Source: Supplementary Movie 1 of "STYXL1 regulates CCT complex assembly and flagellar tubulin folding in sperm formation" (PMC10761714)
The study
STYXL1 is a pseudophosphatase, a phosphatase-family protein lacking residues needed for catalysis, and it is abundant in the testis. The authors used CRISPR-Cas9 targeting exon 5 to make two independent mutant mouse lines, with deletions of 74 bp and 4 bp, and examined male fertility and sperm.

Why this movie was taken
It accompanies the computer-assisted sperm analysis of wild-type and mutant males. Sperm were squeezed from the cauda epididymis and incubated in mHTF medium with 10% FBS at 37 °C for 10 min. No fluorescent marker is described; the image is greyscale. One field is shown at a time, with the genotype printed at top left: the file opens with Styxl1+/+ (wild type) and ends with Styxl1 Δ74bp/Δ74bp (the main mutant line). The authors also mention a Styxl1 Δ4bp/Δ4bp recording; whether and where it appears in this file is not certain from the first and last frames. Frame interval, playback speed and scale are not given.

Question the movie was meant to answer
How do the sperm of each genotype look and move?

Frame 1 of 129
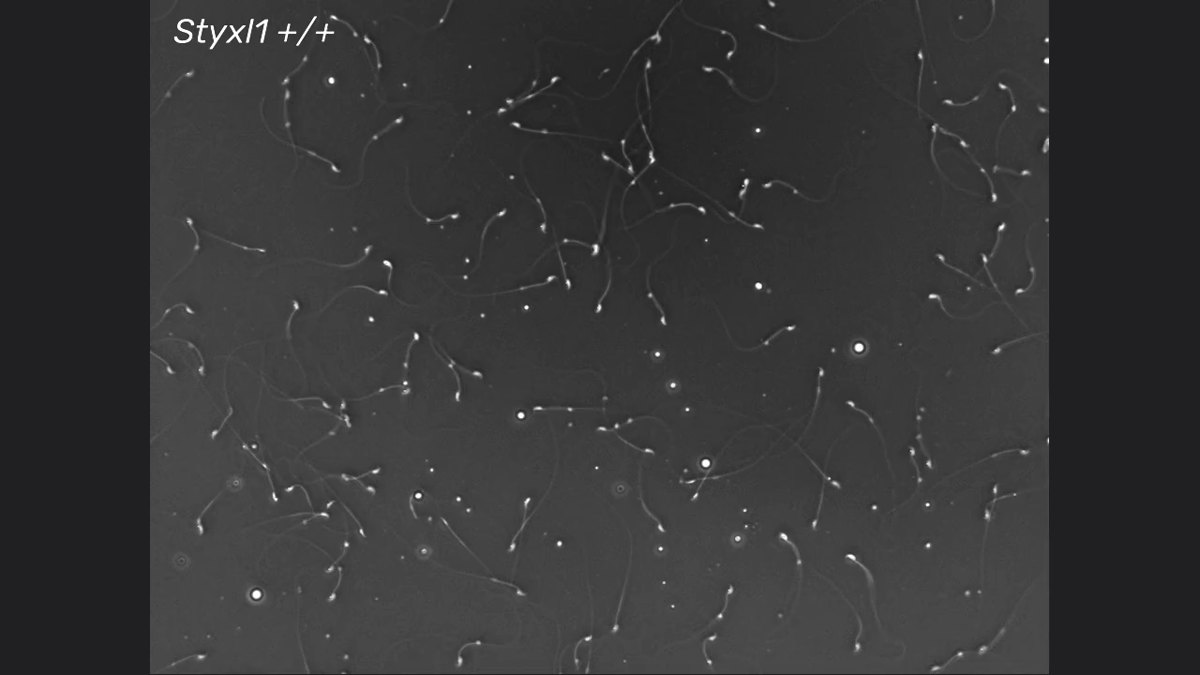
These are mature wild-type mouse sperm, released from the cauda epididymis, where they are stored after acquiring the capacity to swim. Each cell pairs a compact, condensed nucleus with a long flagellum. The mitochondria wrapped around the midpiece and glycolysis along the principal piece supply ATP. Axonemal dyneins use it to slide microtubule doublets against one another, and the sliding becomes bending waves that drive the cell forward. All of this is built during spermiogenesis in the testis, when round spermatids shape the head and assemble the tail, so a fault there should appear later as abnormal form or weak swimming. Removing STYXL1, which is abundant in testis but probably non-catalytic, asks whether sperm construction depends on it.

The wild-type reference population looks well built: many heads show the small, curved, hooked profile typical of mouse, each joined to one long tail whose proximal part is thicker and brighter than the faint distal part. Many tails carry a bead some way behind the head, probably a retained cytoplasmic droplet near the end of the midpiece, common in cauda sperm. Tails are caught in smooth arcs and S-shapes, and cells point in all directions. These shapes are compatible with beating, but a single frame cannot establish motility.

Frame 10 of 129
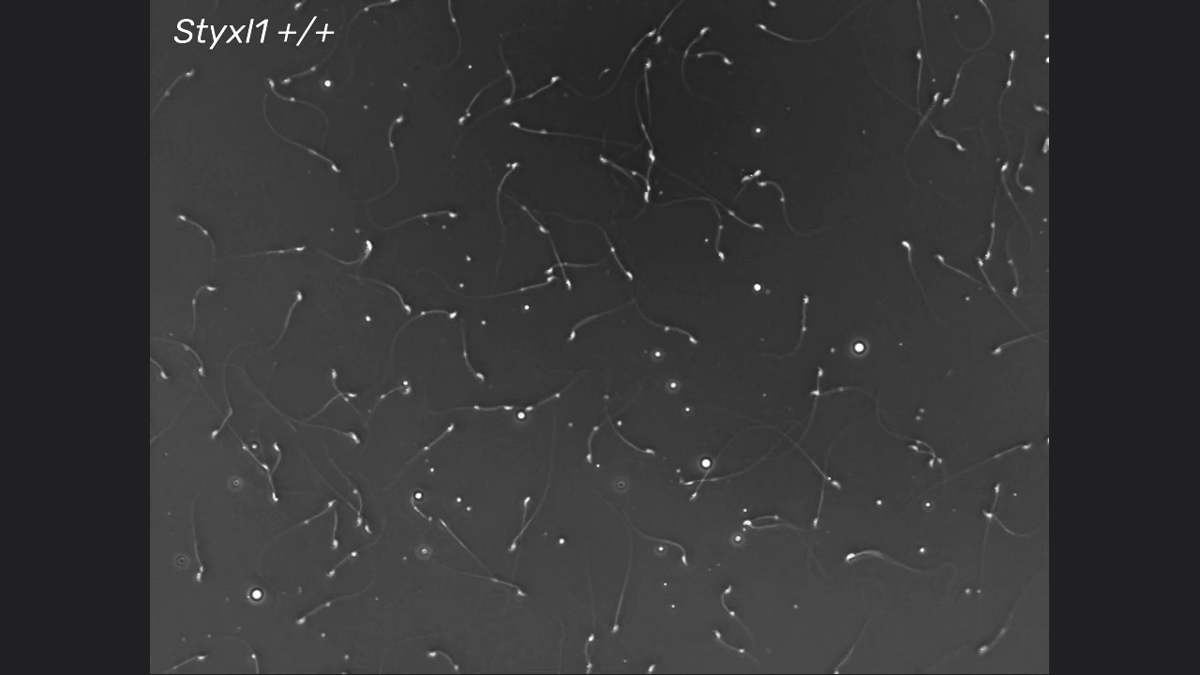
The wild-type sperm are motile: their flagella convert axonemal sliding into alternating bends that push the cells head-first through the medium. In the middle of the field, several cells advance steadily along their own axis by a sizeable fraction of a body length while the midpiece flips from one curve to the opposite one. Round particles nearby hardly shift and neighbouring sperm travel in different directions, so drift cannot explain this. Such reversals fit dynein activity switching between opposite sides of the axoneme, although the switching itself is not visible.

The population is mixed. Some cells keep nearly the same place and shape, so they are inactive or very weak. One in the lower right keeps its head in place while its tail swings around it, probably because the head has stuck to the glass; its motor is working without producing travel. This mixture is the baseline for the mutant. Without a time scale, neither speed nor beat frequency can be read.

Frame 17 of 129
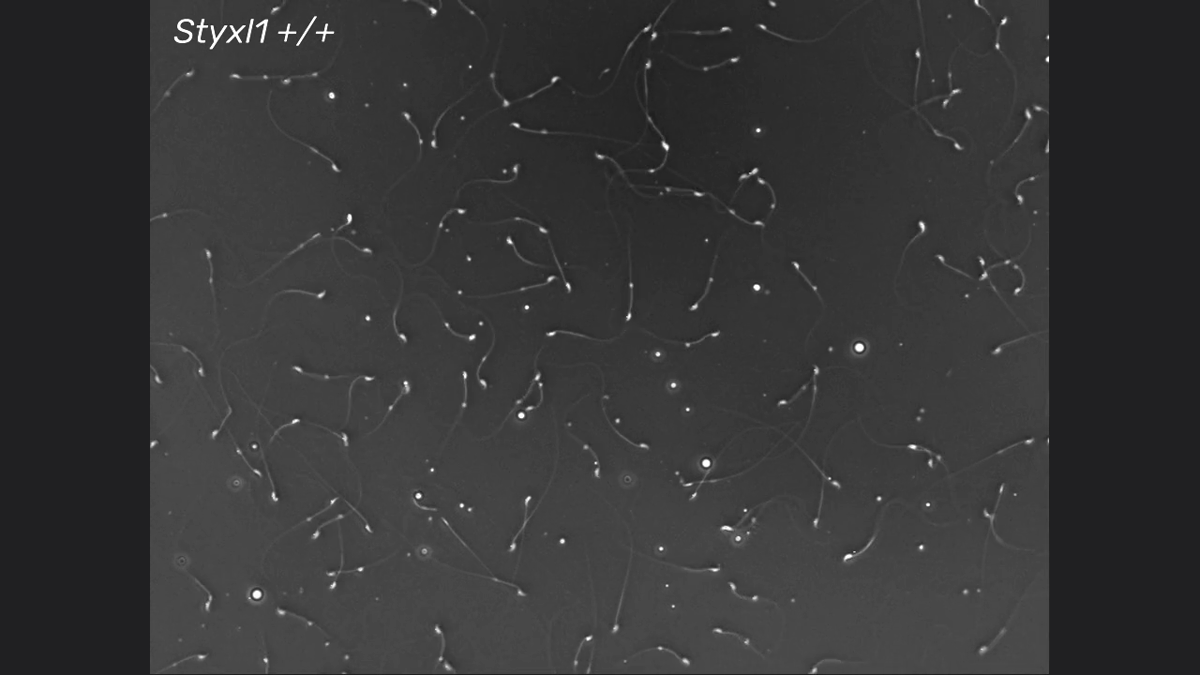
The wild-type sperm keep beating, and the same motor output gives different results depending on how each cell is coupled to its surroundings. Free cells advance: near the middle of the field, one continues head-first by roughly a quarter to a third of its visible length while its midpiece flips from side to side. Another swims along a curve and reorients as it goes, probably because its beat is stronger toward one side, an asymmetry often seen in mouse sperm.

Other cells work without getting far. One a little above centre pivots about a fixed head while its tail swings to a new side. Close by, a neighbour holds both head and midpiece still, yet its distal flagellum changes its bend, so the axoneme is active beyond what is probably a stuck midpiece. Lack of travel therefore does not mean a dead motor. Several cells remain inert throughout, so the mixed baseline stands.

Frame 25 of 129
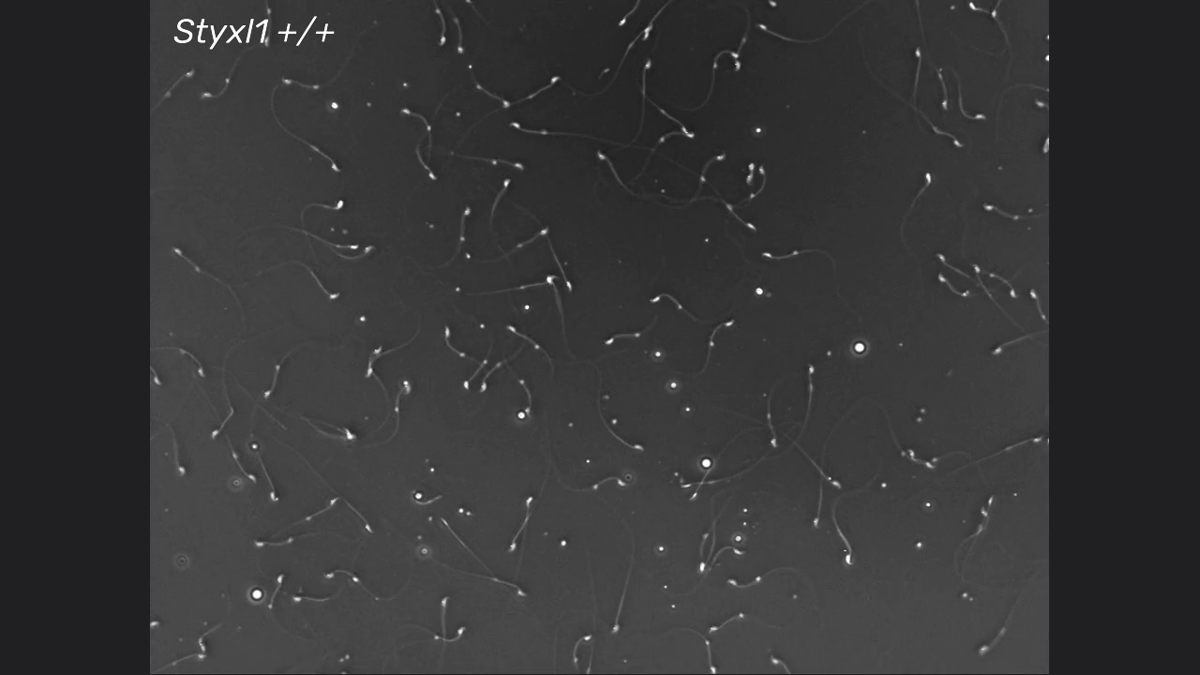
The wild-type sperm are converting their beat into travel along curved paths, and some turn sharply. Left of centre, one cell swims head-first by more than the length of its midpiece, and its midpiece bows to opposite sides on the way, so bend reversal and travel go together. Just below it, another starts lying crosswise, then swings through roughly a right angle, its tail following behind, and ends with its head against an inert sperm. A third turns by a similar amount but gains little distance. Other travellers also bend their paths, some one way and some the other.

Such turns probably reflect uneven bending to the two sides, sometimes helped by contact with the glass. They do not by themselves show hyperactivation, the deep, whip-like beating that in mouse usually needs longer capacitation. The sperm touched at the end of the turn, and its bent neighbour, keep their pose throughout, so flow is not carrying the swimmers. The wild-type benchmark is therefore sustained but curving propulsion alongside an inactive minority.

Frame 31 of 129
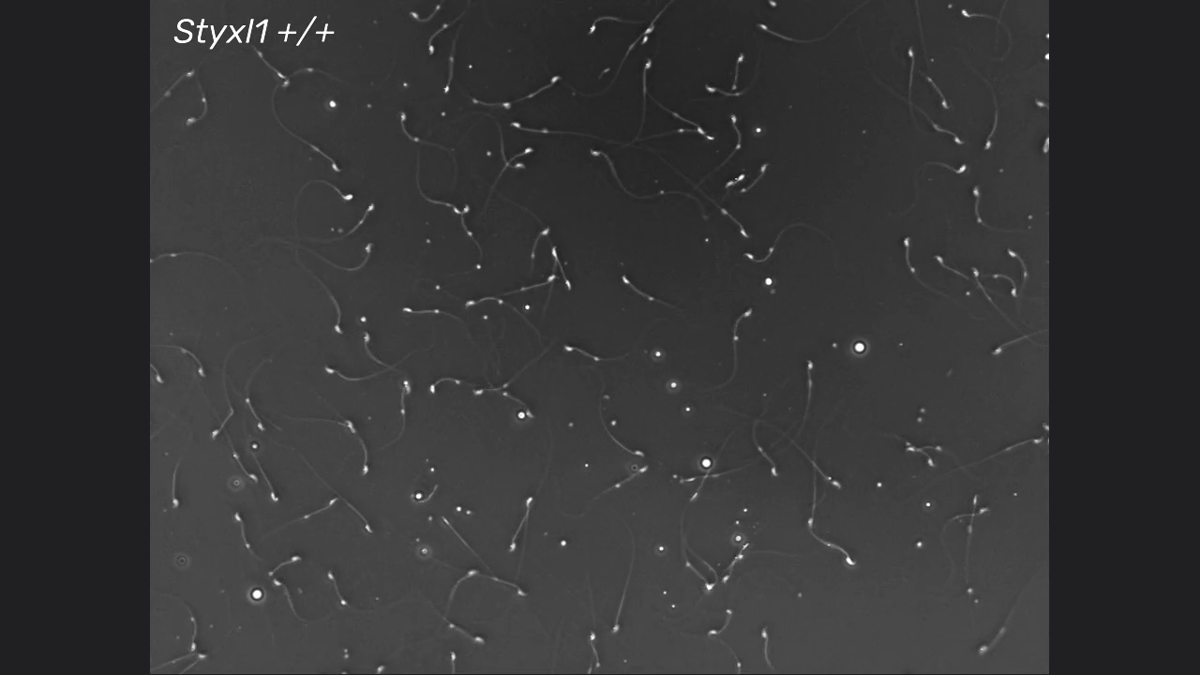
Each wild-type sperm is running its own flagellar oscillator, with no sign that neighbours must beat in step. Near the middle of the field, two cells swim roughly the same way, each advancing by about the length of its midpiece, and their midpieces repeatedly change curvature. The two are sometimes bowed alike and sometimes oppositely, so each axoneme probably sets its own rhythm through local mechanical feedback on dynein.

Contact with neighbours does not necessarily halt this motor. One sperm slips head-first past a cluster of nearly stationary cells. Above and to the left, another swims down until its head lies beside that of a cell whose own head stays put while its midpiece keeps flexing, probably because it is stuck to the glass. Whether the two heads adhere cannot yet be told. Because this arrival runs against the direction of the central pair, shared flow does not explain the travel. Active swimming remains the dominant wild-type behaviour.

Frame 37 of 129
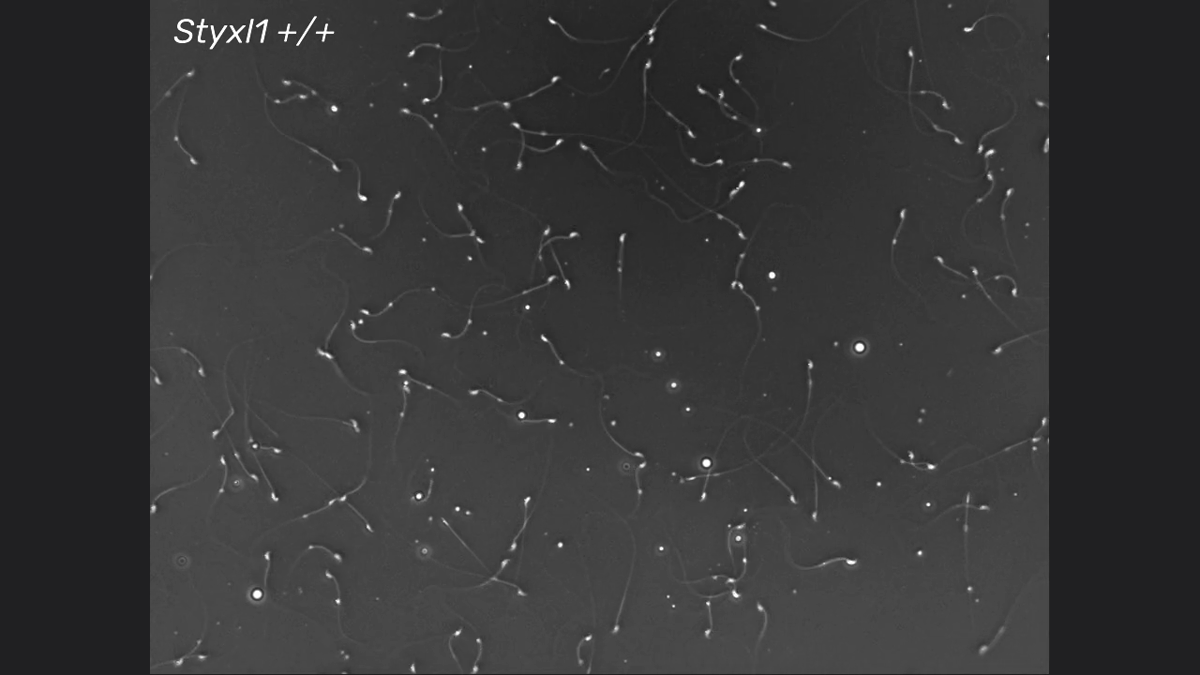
The wild-type sperm turn bending waves into travel through viscous drag: at this scale inertia is negligible, and a slender tail meets more resistance moving sideways than lengthwise, so a wave running toward the tip pushes the cell head-first. One cell right of the central inert group advances by slightly more than its midpiece length while swinging its axis by nearly half a right angle. Its midpiece bows and straightens on the way, so propulsion and steering again occur together. Below it, another advances less although its midpiece bends repeatedly, some of it deeply, showing that strong bending need not buy distance.

The two heads that met earlier separate: one stays put while its neighbour appears to slide past, so any adhesion was at most brief. Toward the lower right, a cell swings its tail about an unmoving head, probably held to the glass. The inert minority keeps its pose, and the wild-type baseline is unchanged.

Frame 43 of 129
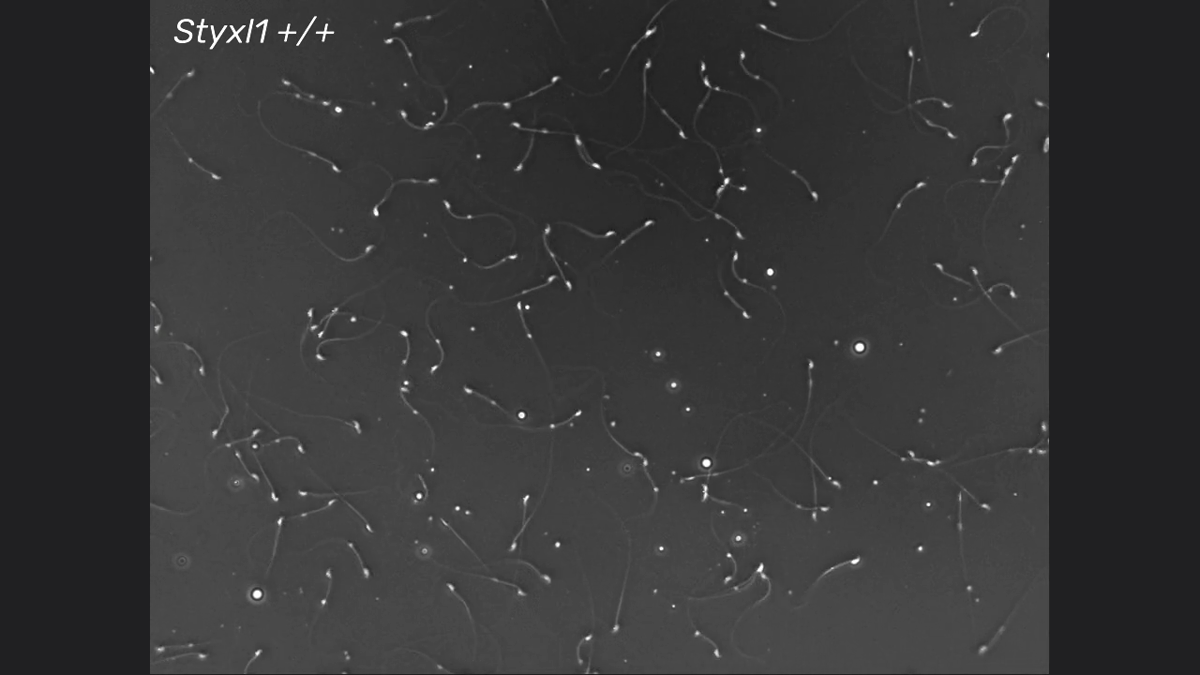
The wild-type sperm keep propelling themselves independently, and most travellers are drawing arcs or near-loops, not straight lines. Ten fast sperm, each followed for 26 to 43 frames up to this point, have turned by about 50 to 240 degrees, some clockwise and some anticlockwise. In other mouse sperm an asymmetric beat gives a circular path when the cell does not roll about its long axis, and the direction depends on which cheek of the head faces the observer (PMC4354980); that probably applies here.

Left of the central inert pair, two neighbours separate: one swims toward that pair by about the length of its midpiece, while the other moves slightly the opposite way. Just below, another turns downward through a large angle with its tail trailing. These divergent paths again argue against shared flow. Farther left, two swimmers move up beside a third whose head stays put, then mostly bend locally, probably blocked by contact. True adhesion is unproven, and they form no cooperative swimming group. The inert pair keeps its pose, so the wild-type baseline holds.

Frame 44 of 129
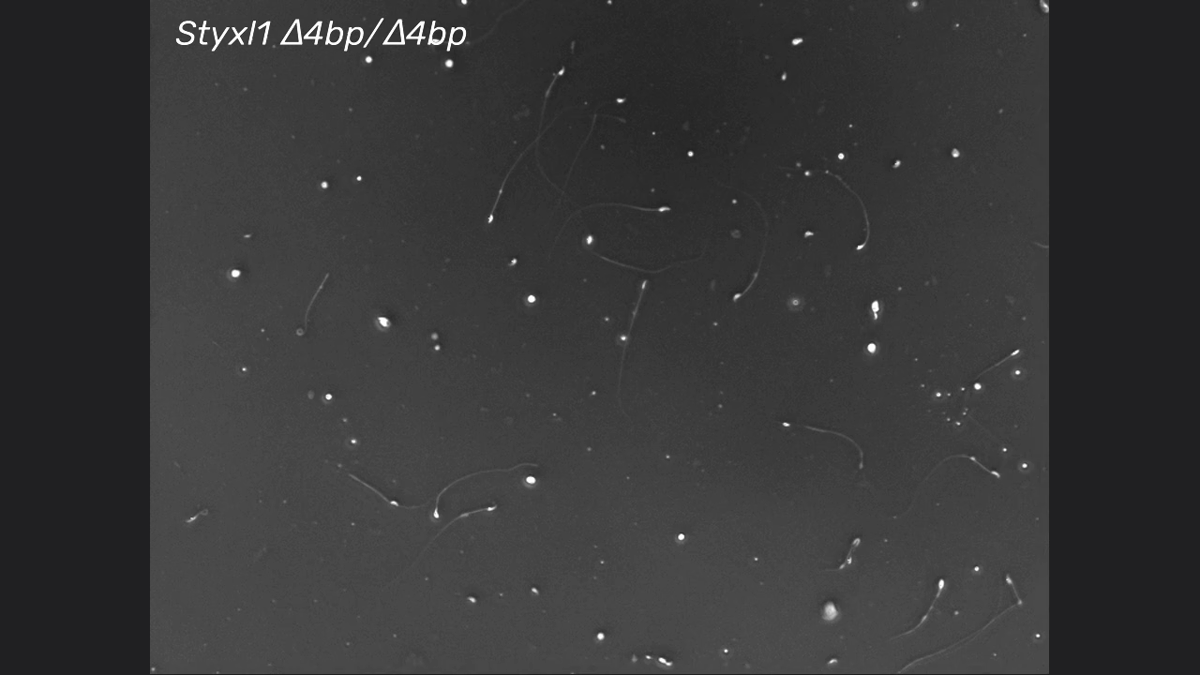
The movie now shows sperm from another male, a Styxl1 Δ4bp/Δ4bp mutant, so this is a change of sample, not a change in the wild-type cells. A 4 bp deletion shifts the reading frame, so normal STYXL1 is probably lost. The epididymal sample looks depleted: only about twenty recognisable tailed sperm lie in the field, against several dozen before, among small compact bodies without visible tails. Some of these may be detached heads or cell remnants. Different dilution could contribute to the low density.

The surviving sperm also look less well built. Many heads are small or blunt, without a clear hook; one tail appears to have no normal head, one head seems separated from its tail by a gap, and another cell looks tightly folded. This mixture suggests faulty head shaping and tail assembly or attachment during spermiogenesis, perhaps through the microtubule structures that guide both. Some long, curved flagella still form; whether they beat cannot be judged yet.

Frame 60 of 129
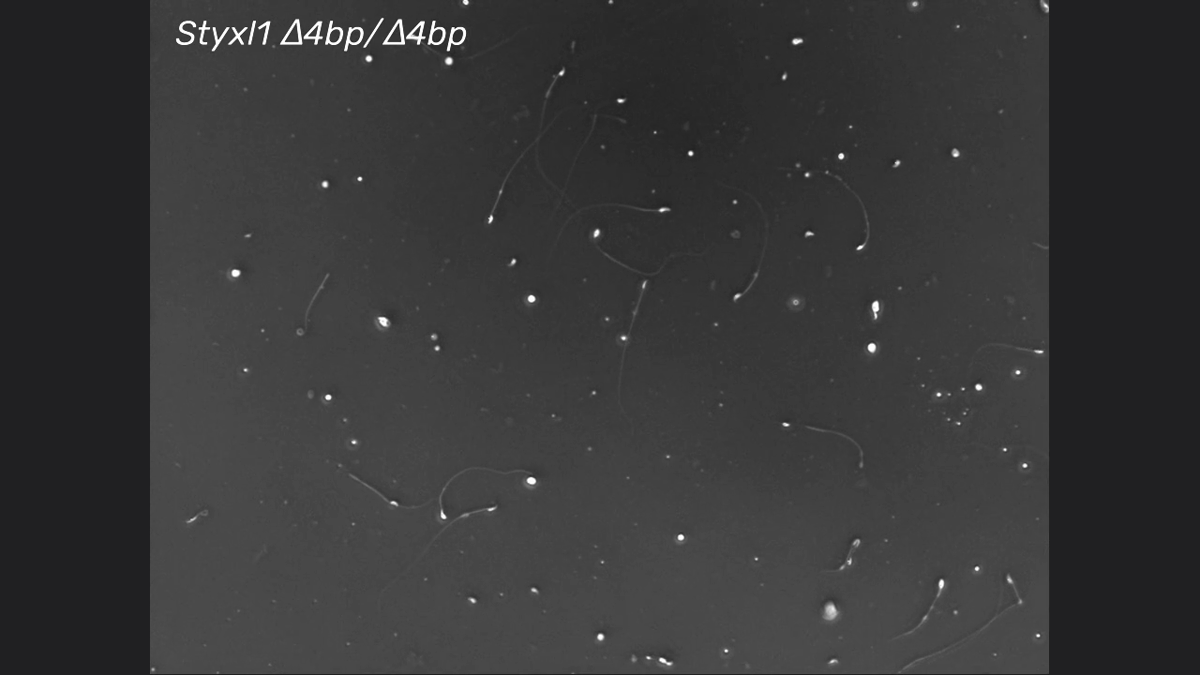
The Styxl1 Δ4bp/Δ4bp sperm show that loss of normal STYXL1 does not abolish the flagellar motor, but few cells use it to travel. Near the right edge, one sperm swims head-first and leaves the field, its midpiece changing curvature as it goes. Just above, another advances by roughly half a midpiece length as its straight tail becomes bowed. A third, near the top edge and partly hidden by the printed genotype, creeps head-first while its exposed tail alternates its bends. Particles beside these cells hardly move, so flow is not carrying them. These cells must have a working axoneme and ATP supply.

Two others, one near the centre and one at lower left, shift their heads by about a head length or less as their tails bend; weak beating or tethering could explain this. Most remaining sperm hold the same pose, including the folded cell and the one with a gap between head and tail. That gap stays constant, but with both parts inert, it cannot show whether they are still joined. The inactive fraction looks larger than in wild type, probably reflecting defective assembly or cell death, though this is one sparse field.

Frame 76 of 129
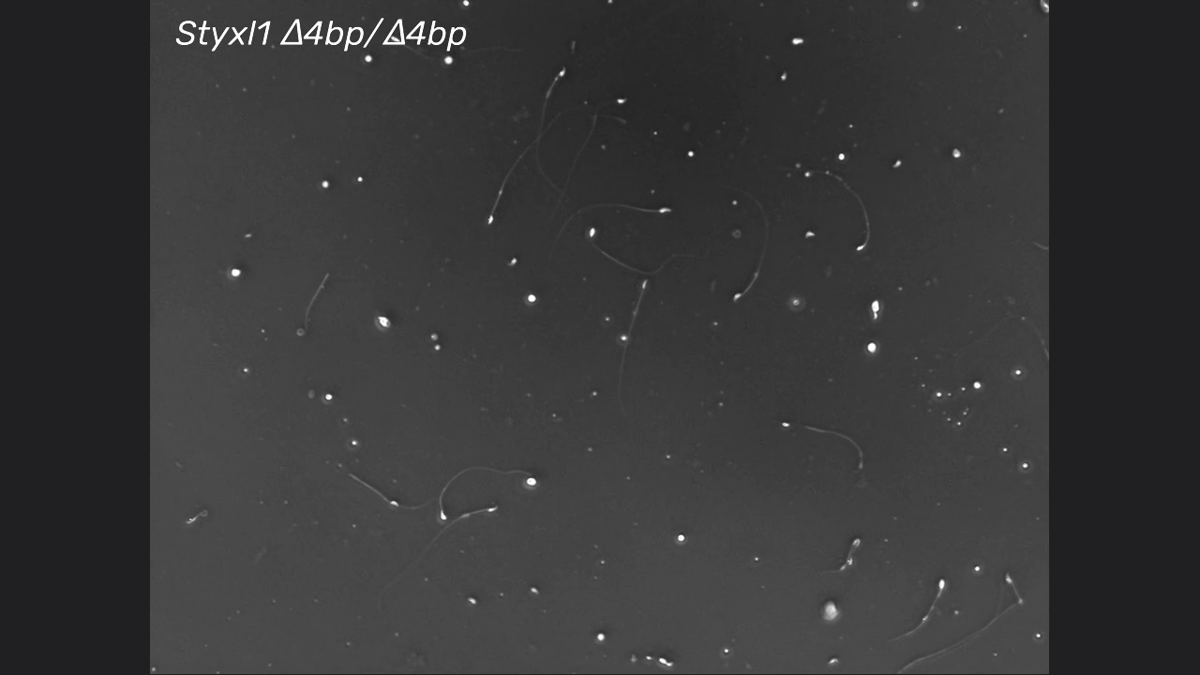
The Styxl1 Δ4bp/Δ4bp sample keeps a small number of working motors. Near the right edge, one sperm's head slips out of the field and its trailing flagellum rises into a higher arch and tilts, so the cell is bending and turning as it leaves. Much of its tail remains in view, so net progress is modest. Near the top edge, the sperm partly hidden by the printed genotype continues to edge head-first while its visible tail swings and changes its bend. Nearby particles stay in place, which rules out flow. Both cells can still generate dynein-driven bends, although without a time scale no absolute speed can be read.

Near the centre, another sperm rocks its small head and changes the bend of its tail but hardly advances, so it is weakly active or tethered. Nearly all other tailed cells keep their exact curves, including the one with the head-tail gap. Such fixed poses suggest that these axonemes are not cycling, from faulty assembly, energy failure or cell death; the movie cannot separate these. Losing swimmers past the edge also makes this sparse field look progressively less motile.

